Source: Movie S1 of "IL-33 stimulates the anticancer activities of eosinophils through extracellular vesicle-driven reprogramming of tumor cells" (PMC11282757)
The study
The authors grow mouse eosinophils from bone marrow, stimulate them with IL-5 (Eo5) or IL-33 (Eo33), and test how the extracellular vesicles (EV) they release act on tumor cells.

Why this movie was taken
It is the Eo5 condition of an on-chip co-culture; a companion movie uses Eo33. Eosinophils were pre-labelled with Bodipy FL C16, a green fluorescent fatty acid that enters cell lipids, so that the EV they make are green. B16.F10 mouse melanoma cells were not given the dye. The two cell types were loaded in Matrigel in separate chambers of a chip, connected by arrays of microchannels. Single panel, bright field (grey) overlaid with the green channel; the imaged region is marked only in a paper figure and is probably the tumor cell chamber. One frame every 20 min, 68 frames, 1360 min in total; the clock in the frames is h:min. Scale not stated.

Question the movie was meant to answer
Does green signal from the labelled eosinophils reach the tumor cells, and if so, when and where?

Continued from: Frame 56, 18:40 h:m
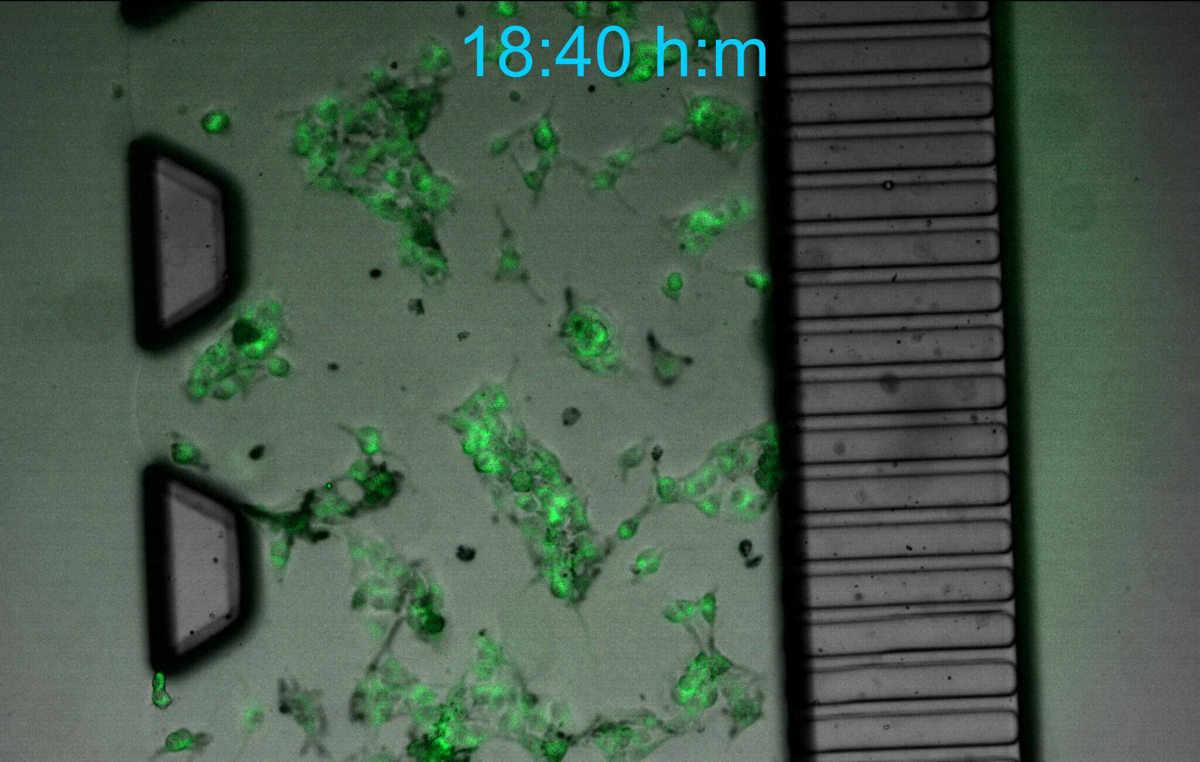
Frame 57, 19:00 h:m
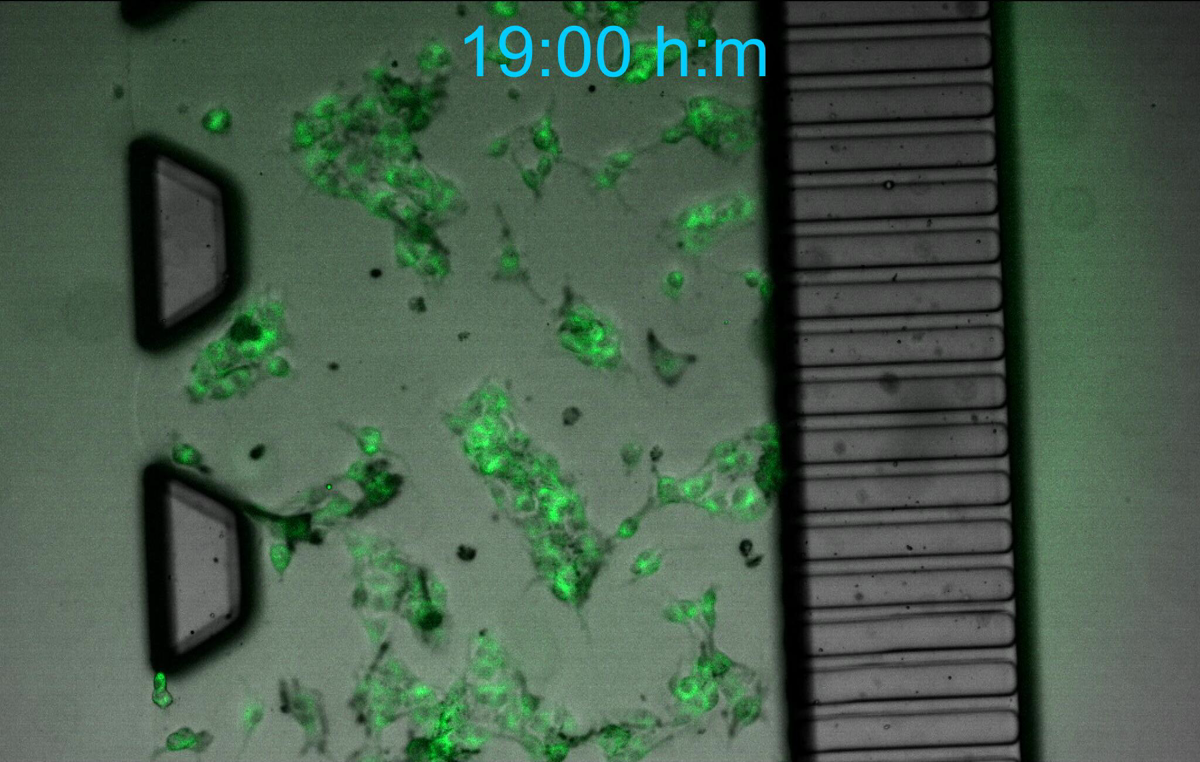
The melanoma cells are now remaking their links, and at least one has failed. The long process that joined the group below the dark pair to the lower-end network is gone within 20 min, leaving a dark stub at the network and a short dark bar inside the group. Either adhesion gave way under actomyosin tension or the process was withdrawn, so some of these links are transient. The dark cell beside the lower post likewise draws its body into a compact block, still tethered to the post, while its dark bridge toward the pair thins. The small cell joining the mid-chamber strand to the channel-side group holds on, and the strand's lower edge extends toward it.

Within the strand, cells rearrange and bright Bodipy patches shift with them, and such redistribution needs no new uptake. Gel, cells and the haze beyond the channels all brighten by a similar fraction in this one step; a change shared by every compartment is more likely an imaging fluctuation than new label, so retention remains the simplest reading.

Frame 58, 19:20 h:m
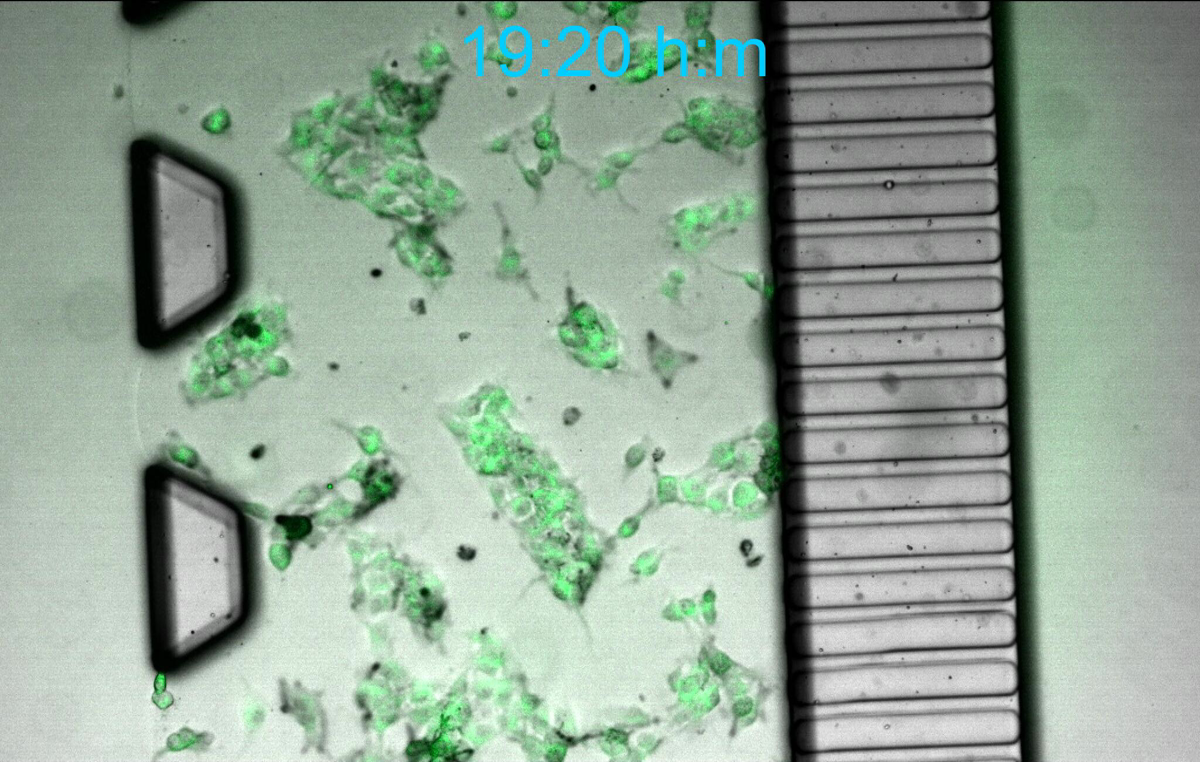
The dark melanoma cell beside the lower post has now let go of it. Its thick dark process disappears within 20 min, leaving a compact body with one blunt stub facing the post. Adhesions at that end probably released and actomyosin contraction reeled the process in. A slender, paler labelled cell or process, previously masked, now lies between the post and the stub, so the group may still be linked there. Paler cells also keep the dark body joined to the neighbouring dark pair. In the group below, the dark bar has shortened to a spot, and the stub at the lower-end network is now a small round remnant, which fits completion of the failed link's retraction.

The angular cell near the channels keeps its three processes. Transmitted light doubles across the whole field, which makes this cell look paler and lowers Bodipy contrast everywhere, so neither its paleness nor the apparently weaker label elsewhere is evidence of a biological change.

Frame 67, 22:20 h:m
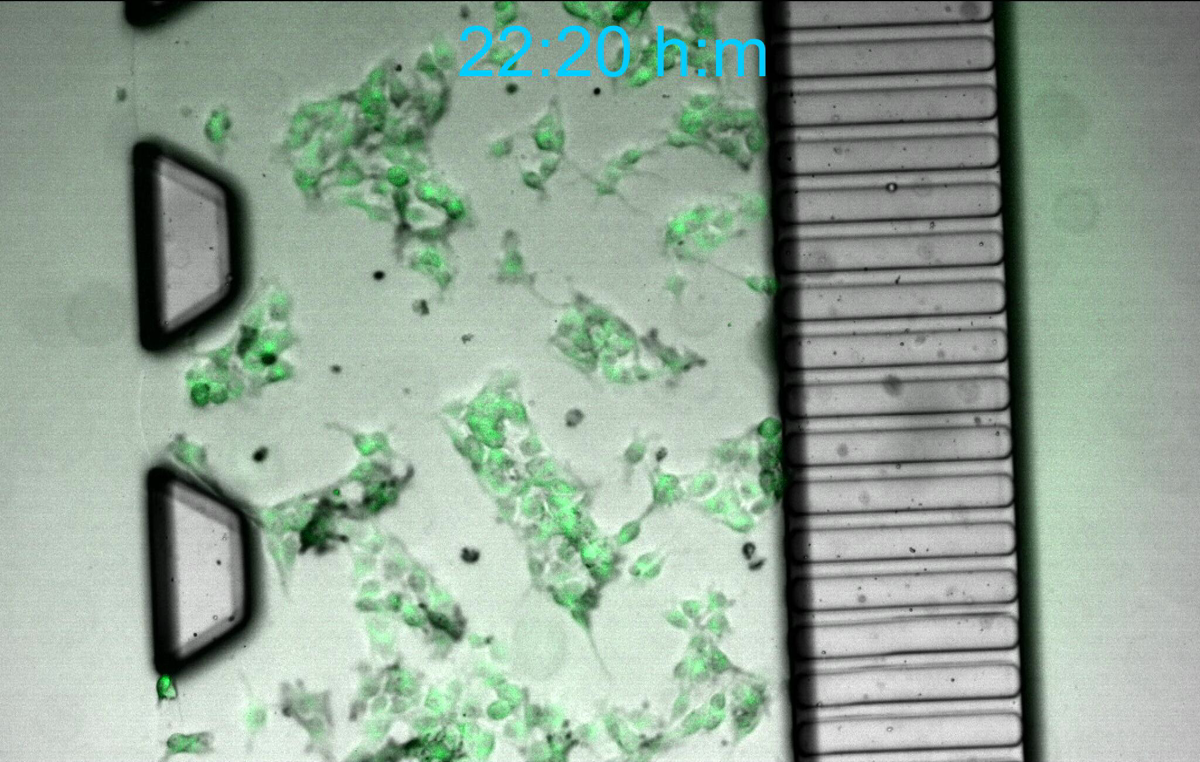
The melanoma groups keep flattening into thin, cohesive sheets while single cells round up, re-spread and trade links. The mid-chamber group nearest the angular cell loosens and joins it by 22 h 20 min, probably through protrusion followed by adhesion. In the upper cluster, a dark cell at the lower edge becomes nearly spherical by 21 h, then spreads again by 21 h 40 min. This could be mitotic rounding or brief detachment; no daughters can be distinguished. The dark cell beside the lower post grows a tail by 20 h 40 min, extends back along the post by 21 h 20 min, then withdraws from it by 22 h and swings toward its group. Its earlier release was therefore temporary, and paler cells still tether the group to the post.

Bodipy stays in the tumor cells, with no second rise in cells or gel. Their signal drifts down slightly, as dilution by growth, lipid turnover or bleaching would cause. The movie thus supports transfer that began near 3 h and lasting retention, but cannot show that vesicles carried the label.

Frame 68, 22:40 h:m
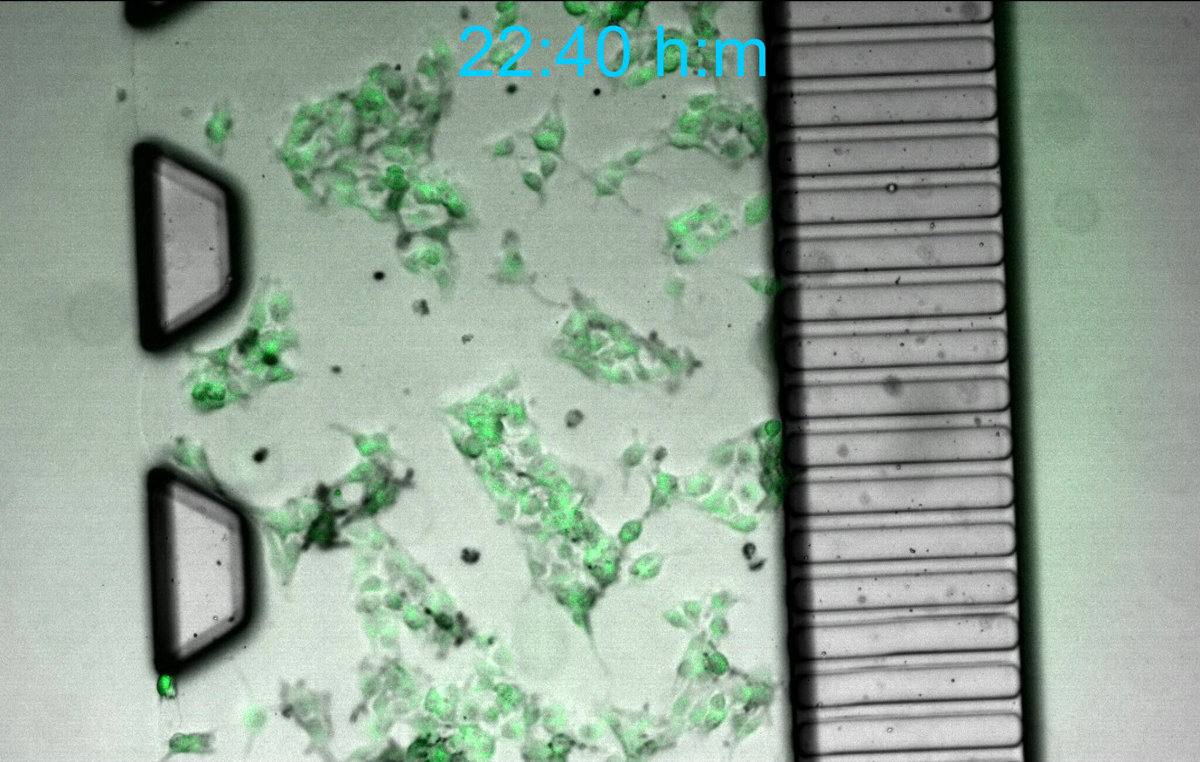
The melanoma cells end the movie still remodelling their networks while holding their Bodipy. In 20 min the dark cell beside the lower post draws into a compact, star-shaped body, and its dark connection toward the neighbouring pair breaks up into thinner processes. Paler labelled cells still join it to the post and the group. In the group below, the elongated dark cell also shortens, leaving small dark fragments or processes beside it. Contraction and partial release of adhesions probably drive both changes. The mid-chamber strand stays cohesive as cells at its upper end rearrange and the bright Bodipy patch there changes shape, which needs no new uptake.

Neither gel nor tumor cells brighten. Label that first entered cells near 3 h 20 min, and that they went on gaining until about 14 h, persists to the end; the slight late dimming could be dilution, turnover or bleaching. The timing supports transfer by a carrier too small to resolve; separating vesicles from free or protein-bound fatty acid would need vesicle-depleted and dye-only controls.

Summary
B16.F10 melanoma cells in Matrigel acquired Bodipy-labelled lipid and kept it while building multicellular networks. At 20 min they were mostly round and unlabelled. By 2 h some sent out thin processes, probably testing integrin contacts with the matrix. Bodipy haze meanwhile rose beyond the channels, on the presumed eosinophil side. From about 2 h 40 min haze entered the tumor-side gel at its lower channel-side corner and crossed the field within an hour or so; lower cells brightened by about 3 h 20 min, and most cells exceeded the gel by 5 h. The gel fell until 6 h, then stayed almost level, while cell-held label more than doubled between 5 h and about 14 h, then levelled off. Lipid was therefore probably internalized and held in endosomes, membranes or droplets. From about 9 h groups spread, bridged and merged; by 12 h 40 min they formed loose networks, later cohesive sheets. Links remained dynamic: one long process was lost by 19 h, and a dark cell released the lower post by 19 h 20 min, then briefly re-extended along it. At least five probable divisions were seen between about 12 h and 16 h 20 min, so growth adds to spreading.

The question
Partly answered. Tumor cells clearly gain Bodipy signal: it is absent at 00:20, starts at about 3 h 20 min in the chamber's lower end, is widespread by 05:00, grows until about 14 h and persists to 22:40. A second haze rise beyond the channels, from about 7 h and steep after 11 h, brings no distinct second gain. Eosinophils are the intended source, but none is recognizable, the visible channels never fill, and no even front leaves their mouths, so neither origin nor route is shown. The carrier is unresolved. Cells turn Bodipy FL C16 into phospholipids of vesicle membranes (PMC12249355), but melanoma cells also take up the dye directly and store it in droplets (PMC10238408). Vesicle-depleted medium and dye-only chips would help decide.

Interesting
First, label enters the gel as a pulse from one corner, and leaves that corner first. In the Eo33 companion it comes from the post side by about 1 h 20 min, with no earlier rise beyond the channels. Flow along the chambers could explain both. I am fairly confident of the pattern, not the cause. Imaging the whole chip with an inert fluorescent tracer would test this.

Second, debris-like ragged bodies stay near gel level throughout while isolated intact cells roughly double their label after 5 h, suggesting that uptake needs a living cell or intact membranes. Confidence is moderate: debris may hold little lipid. Dark cells also look dim, but pigmented melanoma states take up more fatty acid (PMC10238408), so melanin probably masks their dye. A viability dye, cooling, endocytosis inhibitors and blocking of fatty acid transport could separate the routes.

Third, compact clumps become cohesive sheets after label arrives. Eosinophil factors might strengthen cell-cell adhesion, but matrix attachment and growth alone could do this, and cells in the Eo33 chip also spread and fill the chamber. The change is clear; a link to eosinophils is a guess. Chips without eosinophils, with isolated vesicles, and with cadherin imaging or blockade would test it.

